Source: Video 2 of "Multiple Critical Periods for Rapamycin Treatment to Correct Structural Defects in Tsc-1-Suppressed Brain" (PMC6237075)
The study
The authors use in utero electroporation of Cre-GFP in Tsc1 fl/fl mice to remove Tsc1, a negative regulator of mTOR signalling, from a fraction of cortical progenitors and their progeny. They examine neuronal migration, dendrites and spines, and test the mTOR inhibitor rapamycin.

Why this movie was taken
It is one of two live recordings of embryonic cortical slices made to follow migrating cells and measure their velocity. Embryos were electroporated at about E15.5 and coronal slices (240 µm, occipital) prepared at about E17.5. Green is Cre-GFP; red is mCherry, added to keep cells detectable during serial imaging. Imaging was on an inverted Nikon microscope with a 20x objective at 37°C. Single panel, 33 frames; no clock, scale bar or labels, and the frame interval is not stated. The file has no descriptive caption: the two videos compare wild-type and Tsc1 fl/fl slices, and by citation order this is probably Tsc1 fl/fl, but this is unsure. Slice orientation is not stated.

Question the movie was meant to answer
Do labelled cells change position during the recording, and if so which ones, in what direction and how fast?

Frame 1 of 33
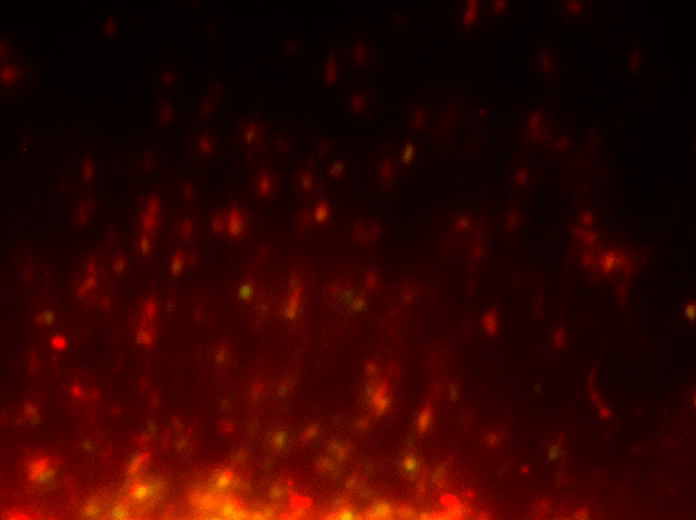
Newborn projection neurons are being filmed on their way out of the germinal zone of the embryonic cortex, about two days after their progenitors were electroporated. Normally, progenitors lining the ventricle produce neurons that pause as multipolar cells in the subventricular and intermediate zones. They then become bipolar and climb radial glial fibres toward the pia, extending a leading process and pulling the nucleus after it in jumps. Cre deletes Tsc1 in floxed cells, releasing mTORC1 from inhibition, which could disturb this polarity switch or the climb itself; whether this slice is floxed or wild-type is uncertain.

The labelled population is already spread along the route. Cells crowd into a dense band, probably the germinal and lower intermediate zones, and thin out away from it, presumably toward the cortical plate. Many scattered cells are spindle-shaped and share roughly one axis, as expected of bipolar neurons on radial fibres, and one near the band carries a long, curved process pointing away from it. Rounder cells could be multipolar, seen end-on or unhealthy. mCherry marks most cells, while Cre-GFP is clear in only some, so recombination cannot be assumed in every cell. Alignment suggests a migratory route, but only later frames can show movement.

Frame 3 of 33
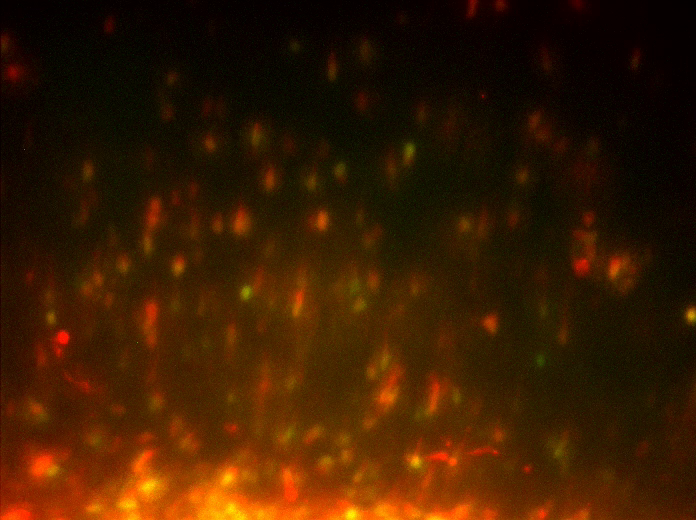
Bipolar neurons are moving little so far, with most spindle-shaped cells keeping their positions, but one just outside the dense band advances. Its process lies ahead of the soma, then the cell body lengthens and shifts outward along the shared radial axis while neighbours stay put. This fits a leading process followed by somal translocation, though the nucleus itself cannot be resolved.

A few strongly mCherry-positive, apparently GFP-poor cells behave differently. The curved cell disappears from its place; a similarly bright elongated cell appears farther outward, then a compact one farther still, probably the same cell. Near the band, another bright cell spreads branches and then stretches across the radial axis. Such rapid reshaping could mean microglia carrying engulfed mCherry, so my earlier reading of the curved cell as a radial neuron may be wrong.

Cre-GFP now shows in more cells, but background rises with it, so this is probably a detection change rather than new Cre expression.

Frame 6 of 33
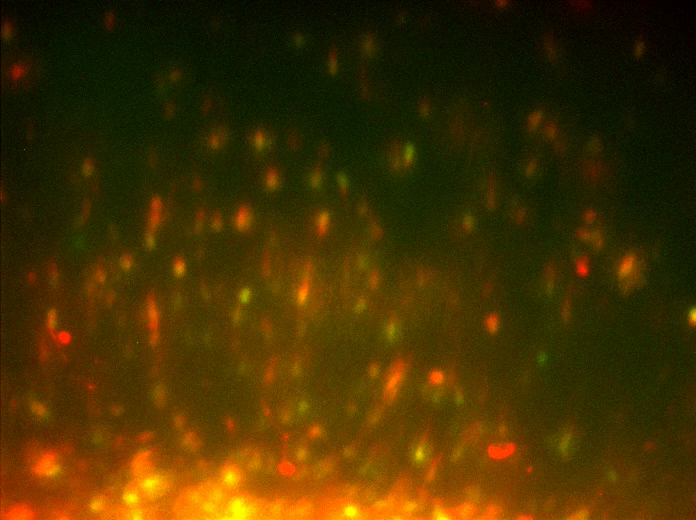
One Cre-GFP-positive neuron just outside the dense band is climbing while most of its neighbours stay put. It leaves the larger spindle-shaped cell beside it and advances outward, with larger steps in the later frames and a thin process ahead. That uneven pace fits saltatory locomotion, in which the leading process anchors and dynein and actomyosin then bring the nucleus up, though neither is visible here. Its spindle-shaped neighbour narrows and gains little ground, trailing a process toward the band. Another nearby, mostly mCherry cell, which had just advanced, shortens from a spindle into a ball, which could be a soma compacting between steps, a loss of polarity or early damage.

The branched mCherry cell lying across the radial axis breaks into bead-like swellings, then gathers into one large body at its far end. Such fast sideways reshaping strengthens the microglia guess but does not prove it. The previously fast outer cell has stalled as a compact body, while a faint, thin spindle-shaped neuron on its band side moves up toward it.

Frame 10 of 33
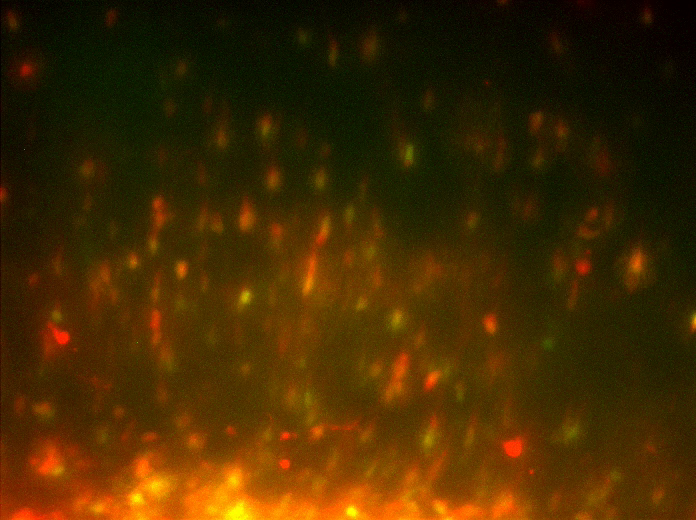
Migration remains uneven and is not all outward. The Cre-GFP-positive climber now gains only a little ground, as expected between jumps, while another GFP-positive neuron at the edge of the band moves up slowly. One small GFP-positive cell farther out instead steps back toward the band in every frame, about two soma lengths in all, passing stationary neighbours, so slice drift cannot explain it. At first its mCherry-marked process lies on the band side, ahead of the soma, so it is probably a neuron reversing along a fibre. Midway out, a second GFP-positive neuron slips back a little and sends a process toward the band, while a spindle-shaped neuron below it climbs. The two now line up and look like one long spindle. Loss of Tsc1 cannot be inferred from such cells.

The mostly mCherry cell that had balled up stretches into a tilted spindle again, so its rounding was reversible and early damage is unlikely. The large spindle beside the climber becomes two-lobed, either from a swelling beside its soma or from two overlapping cells.

Near the band, a thin, beaded mCherry process appears across the radial axis within about two frames. It could be a microglial branch or a tangential neurite. The large sideways body has rounded up and stopped.

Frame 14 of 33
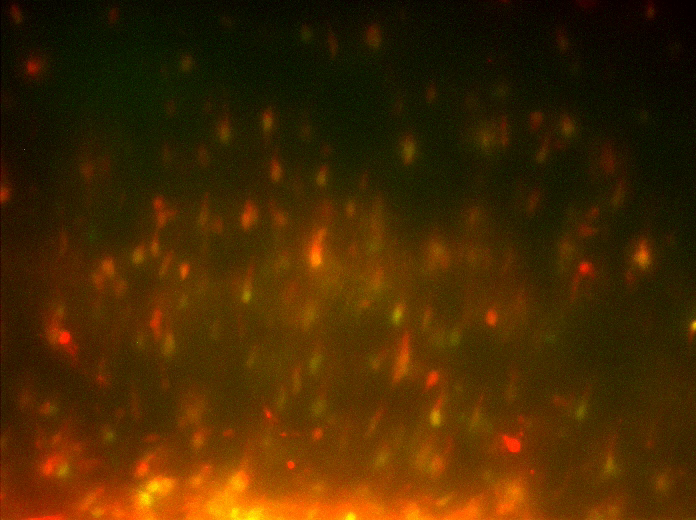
The cells now moving are different from before, as expected if each neuron jumps and pauses on its own schedule. Midway out, the lower of the two aligned neurons climbs more than a soma length, fastest in the middle of the interval, and closes on the outer one, which barely moves. Their somata now overlap as one short, broad body with a stub ahead. It looks like a single long spindle drawing in its rear, but separate cell bodies were visible before they met. The lower neuron's advance fits nucleokinesis, with actomyosin probably pushing from behind. The large mCherry spindle behind the stalled climber also moves up by about a soma length, both ends together, and resolves from two lobes into one tapered cell. A GFP-positive neuron near the band advances as well, behind an mCherry-bright process.

Beside the band, the beaded mCherry process shortens on one side of its small body, extends on the other, then fades into fragments. The stalled sideways body sprouts a small protrusion, so it is probably alive. Such quick probing suits microglia better than migrating neurons, without proving it.

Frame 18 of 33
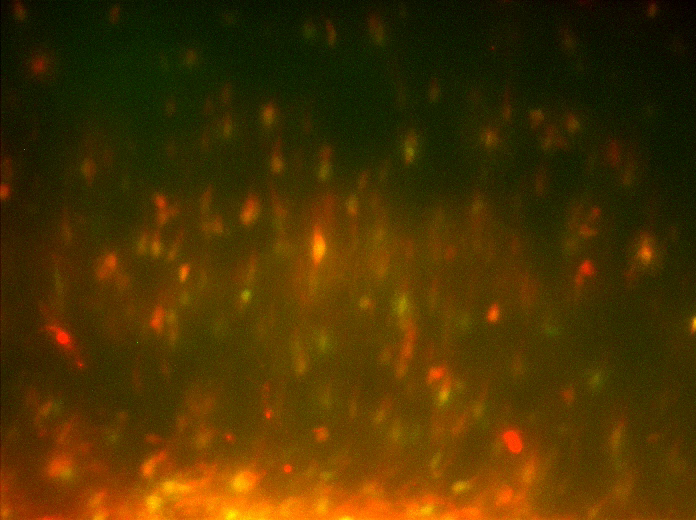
The clearest nucleokinesis now is in the Cre-GFP-positive neuron near the band. Its soma barely moves at first, then closes on the mCherry cell just ahead while its process shortens, showing that the cell body travels faster than the process tip. Dynein and actomyosin probably drive this. Whether the two cells touch or only overlap in depth is unclear.

Other neurons are mostly between jumps. The two midway neurons remain overlapped as one bright body, which gains less than a soma length and tapers at both ends; its thin process toward the band could belong to either. The earlier climber edges forward slightly. Behind it, the large mCherry spindle lengthens at its outer end while its rear stays nearly fixed, probably extending a leading process before its own step.

The mCherry-bright cells still reshape without travelling. The sideways body withdraws its protrusion and becomes a smooth oval, while a round cell at the flank stretches obliquely with a beaded process. This fits microglia, although stressed cells can also bead and round up.

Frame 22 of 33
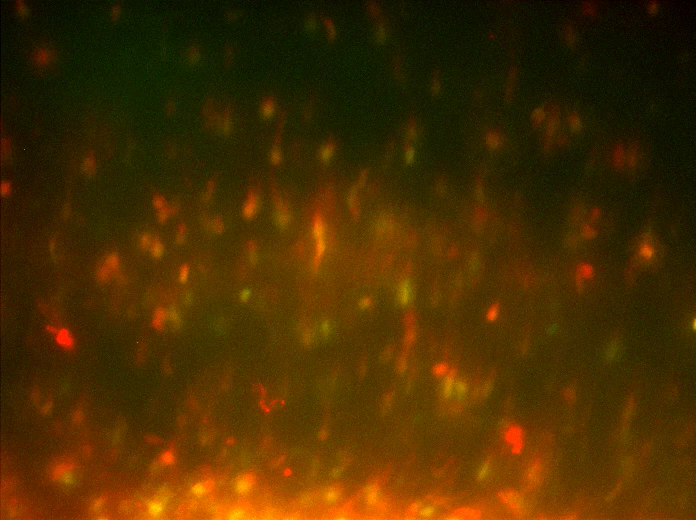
Several Cre-GFP-positive neurons climb together in this interval, while stationary neighbours show almost no drift. The earlier climber resumes its outward advance, and two faint cells to its side also move up. The large mCherry spindle behind it does not follow, so the step I anticipated has not come. The overlapped midway neurons begin to part: their shared body stretches, then in the last frame shows two cell bodies in line, the outer one leading. Which of the two is the earlier climber and which had slipped back cannot be told, because their signals were merged.

Near the band, a second GFP-positive body appears beside the neuron trailing the mCherry cell, probably a neuron arriving from below, though it could be entering focus.

The beaded mCherry cell curves, straightens and branches anew from frame to frame without travelling, while the cell at the flank withdraws its processes into a lobed body. Such probing still suits microglia. The large oval also becomes lobed, so blebbing from stress is possible there.

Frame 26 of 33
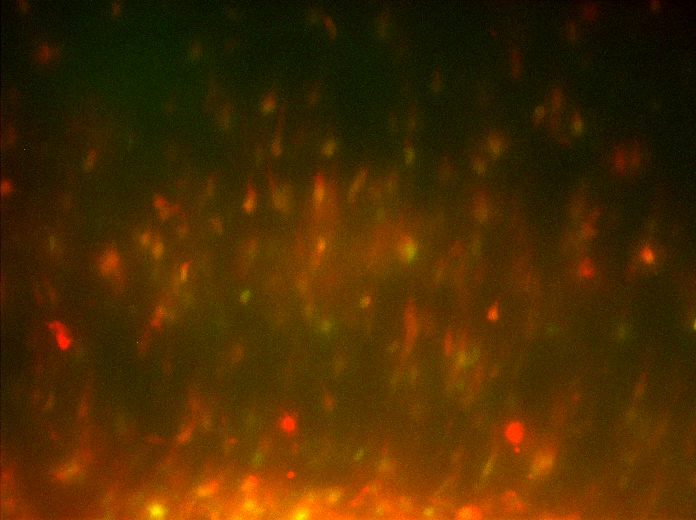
Several neurons are now in the moving phase together, while a few small cells among them hold their positions and so rule out slice drift. The earlier climber advances in every frame, fastest midway, and its elongated soma becomes compact; the mCherry spindle behind it briefly trails a longer process but gains little. The two midway neurons separate fully: the outer one climbs about two soma lengths, mostly in the last step, while its partner stays fixed.

Near the band, the round mCherry cell ahead of the GFP-positive neurons, the same one that balled up early and has waited about 20 frames since, first extends a radial process, then lengthens and moves outward, with those neurons advancing close behind. This order fits a leading process forming before the soma is pulled up, and it shows that a long halt can end in migration.

The beaded mCherry cell abruptly withdraws its arms and becomes a bright ball. This could be a microglial switch to an amoeboid shape, or injury. The large lobed cell also rounds, leaving a small fragment beside it.

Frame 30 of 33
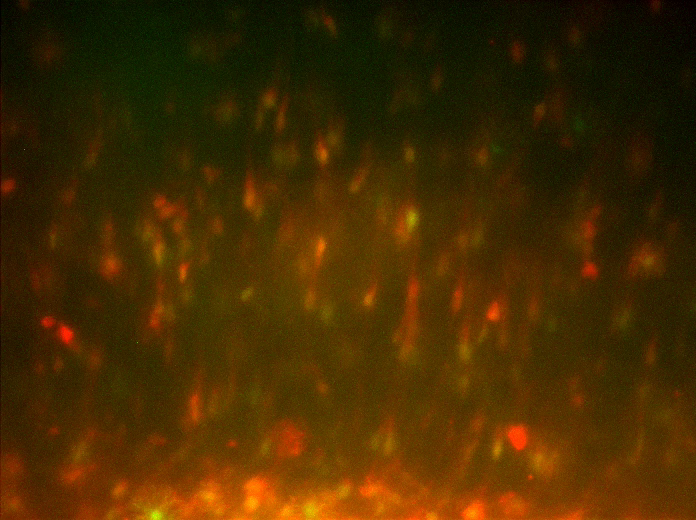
Neurons are climbing in both styles now: one gains ground steadily while another waits, then jumps. The outer neuron that left the midway pair climbs about two soma lengths while its partner stays fixed. Behind the earlier climber, the mCherry-bright neuron that ended its long halt also advances in every frame, opening a gap from a GFP-positive neighbour that barely moves. The climber itself creeps, then takes its largest step in the last frame, as expected if tension builds before the soma is released. The large mCherry spindle behind it finally sends its outer end well forward while signal still trails toward the band, so its step seems to be starting. Nearby, a small compact cell keeps its soma still and grows a tapered process outward, probably becoming polarised before it moves.

The mCherry-bright cell at the flank stretches sideways and separates into two bodies. Fragmentation, division or two lobes joined by a thin bridge are all possible. The cell that had balled up near the band abruptly looks broad and dim. Other cells stay sharp and its total mCherry hardly falls, so it has probably spread, or shifted in depth, rather than lost its contents.

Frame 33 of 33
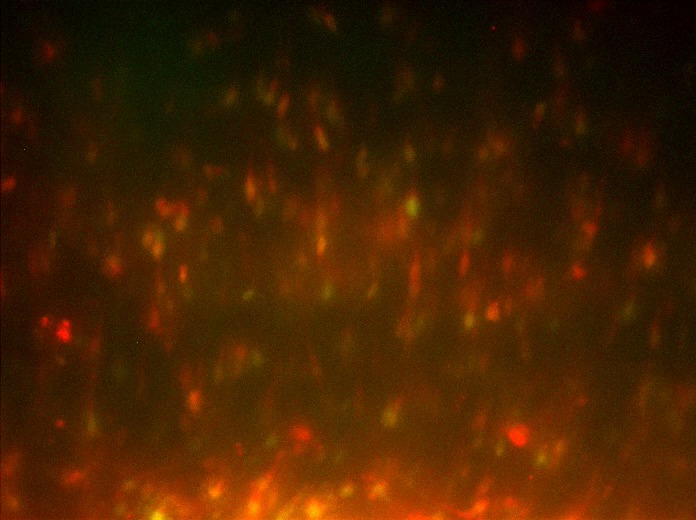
Neurons behind the earlier climber are advancing almost in convoy, while nearby small cells keep their positions. The mCherry-bright neuron again gains ground, and a GFP-positive neuron, probably its lagging neighbour, now follows at a similar pace. Near the band, another GFP-positive neuron climbs steadily behind an mCherry-bright process. The large mCherry spindle continues its step: its outer body moves up, then pauses while its dim rear keeps closing in. Actomyosin may be drawing in the rear, although this could be a second neuron following. Farther out, the outer neuron of the midway pair keeps climbing, and the small GFP-positive cell that backed up early, if it is the same cell, now moves outward too.

At the flank, the mCherry-bright cell becomes three pieces, then a lobed body with a small satellite. This weakens division and favours fragmentation or lobes of one cell. The broad, dim cell near the band partly compacts again, so it had probably not burst.

Overall, most movers go outward in uncoordinated bouts. Without a scale or frame interval, absolute speed cannot be calculated, and the slice alone cannot show a Tsc1 effect.

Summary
Newborn projection neurons climb from the germinal side of the cortical slice toward the pia, normally guided by radial glia. A leading process extends and anchors, then dynein and actomyosin move the soma after it; fibres and motors are not visible here. Times are frame numbers, as there is no clock.

In frames 1–6 most neurons hold still while a Cre-GFP-positive climber leaves the dense band. It gains about one soma length in frames 7–18, then climbs strongly in frames 19–33. A second GFP-positive neuron, starting at the band's edge, climbs about as far. Midway out, one neuron climbs while another backs toward it; they overlap by about frame 14 and part from frame 22, when one climbs on and the other stays fixed. A large mCherry spindle creeps up until about frame 17, stalls, then steps outward in frames 27–33. An mCherry-bright neuron rounds up by frame 5, waits until about frame 24, then climbs some six soma lengths. Bouts thus recur out of step. Some cells barely move throughout, while a few mCherry-bright, apparently GFP-poor cells reshape quickly and mostly stay local after the early frames.

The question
Yes, labelled cells change position, so the movie answers the question partly. Most clear movers are spindle-shaped neurons, many GFP-positive, going radially outward. Frames 6, 18, 26 and 33 show this best: the climber passes about eight soma lengths while some bright cells stay almost in place, which excludes slice drift. Movement is not only outward: a small GFP-positive cell backs toward the band by about three soma lengths in frames 1–10, and the outer midway neuron by about one before the overlap. An mCherry-bright cell moves sideways early on.

Speeds differ between cells and between bouts, but only in relative terms: no scale or frame interval is given. The climber's largest single step is a little over one soma length per frame. Crowding and overlap make some identities uncertain. With genotype unsure in both videos, a Tsc1 effect cannot be judged.

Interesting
1. Some mCherry-bright, GFP-poor cells branch, bead and round up within a few frames (1–6, 18–33), and one probably travels several soma lengths between two frames. They could be microglia that engulfed labelled material, or stressed or dying cells. I am moderately sure they are not ordinary radial neurons. In other work, electroporation made embryonic microglia amoeboid, with more CD45 and less P2RY12, without raising cell death in the cortex [PMC5998590]. Similar rounded mCherry-bright cells occur in the companion video, so they need not reflect genotype. Staining the same slice for Iba1, CD45 and cleaved caspase-3 would distinguish these.

2. Neurons near the band advance one behind another (frames 18–33). They may share a radial fibre or respond to a common cue; chance alignment in depth is possible, so confidence is low to moderate. Confocal imaging with labelled radial glia, and comparison with randomised tracks, would test it, and would also show whether reversing neurons stay on one fibre.

3. A few bright cells hold position throughout (frames 1–33) while neighbours pass. Arrest, long pauses, damage or Tsc1 loss could explain it; the mCherry-bright neuron's restart shows that a halt of about 20 frames need not be permanent. In other work, Tsc1 knockout by electroporation at E15.5 left about half of the neurons outside layer 2/3 [PMC10942629], but that is an end point, not a speed. Longer imaging with a viability dye, then phospho-S6 staining of tracked cells in both genotypes with and without rapamycin, would help.

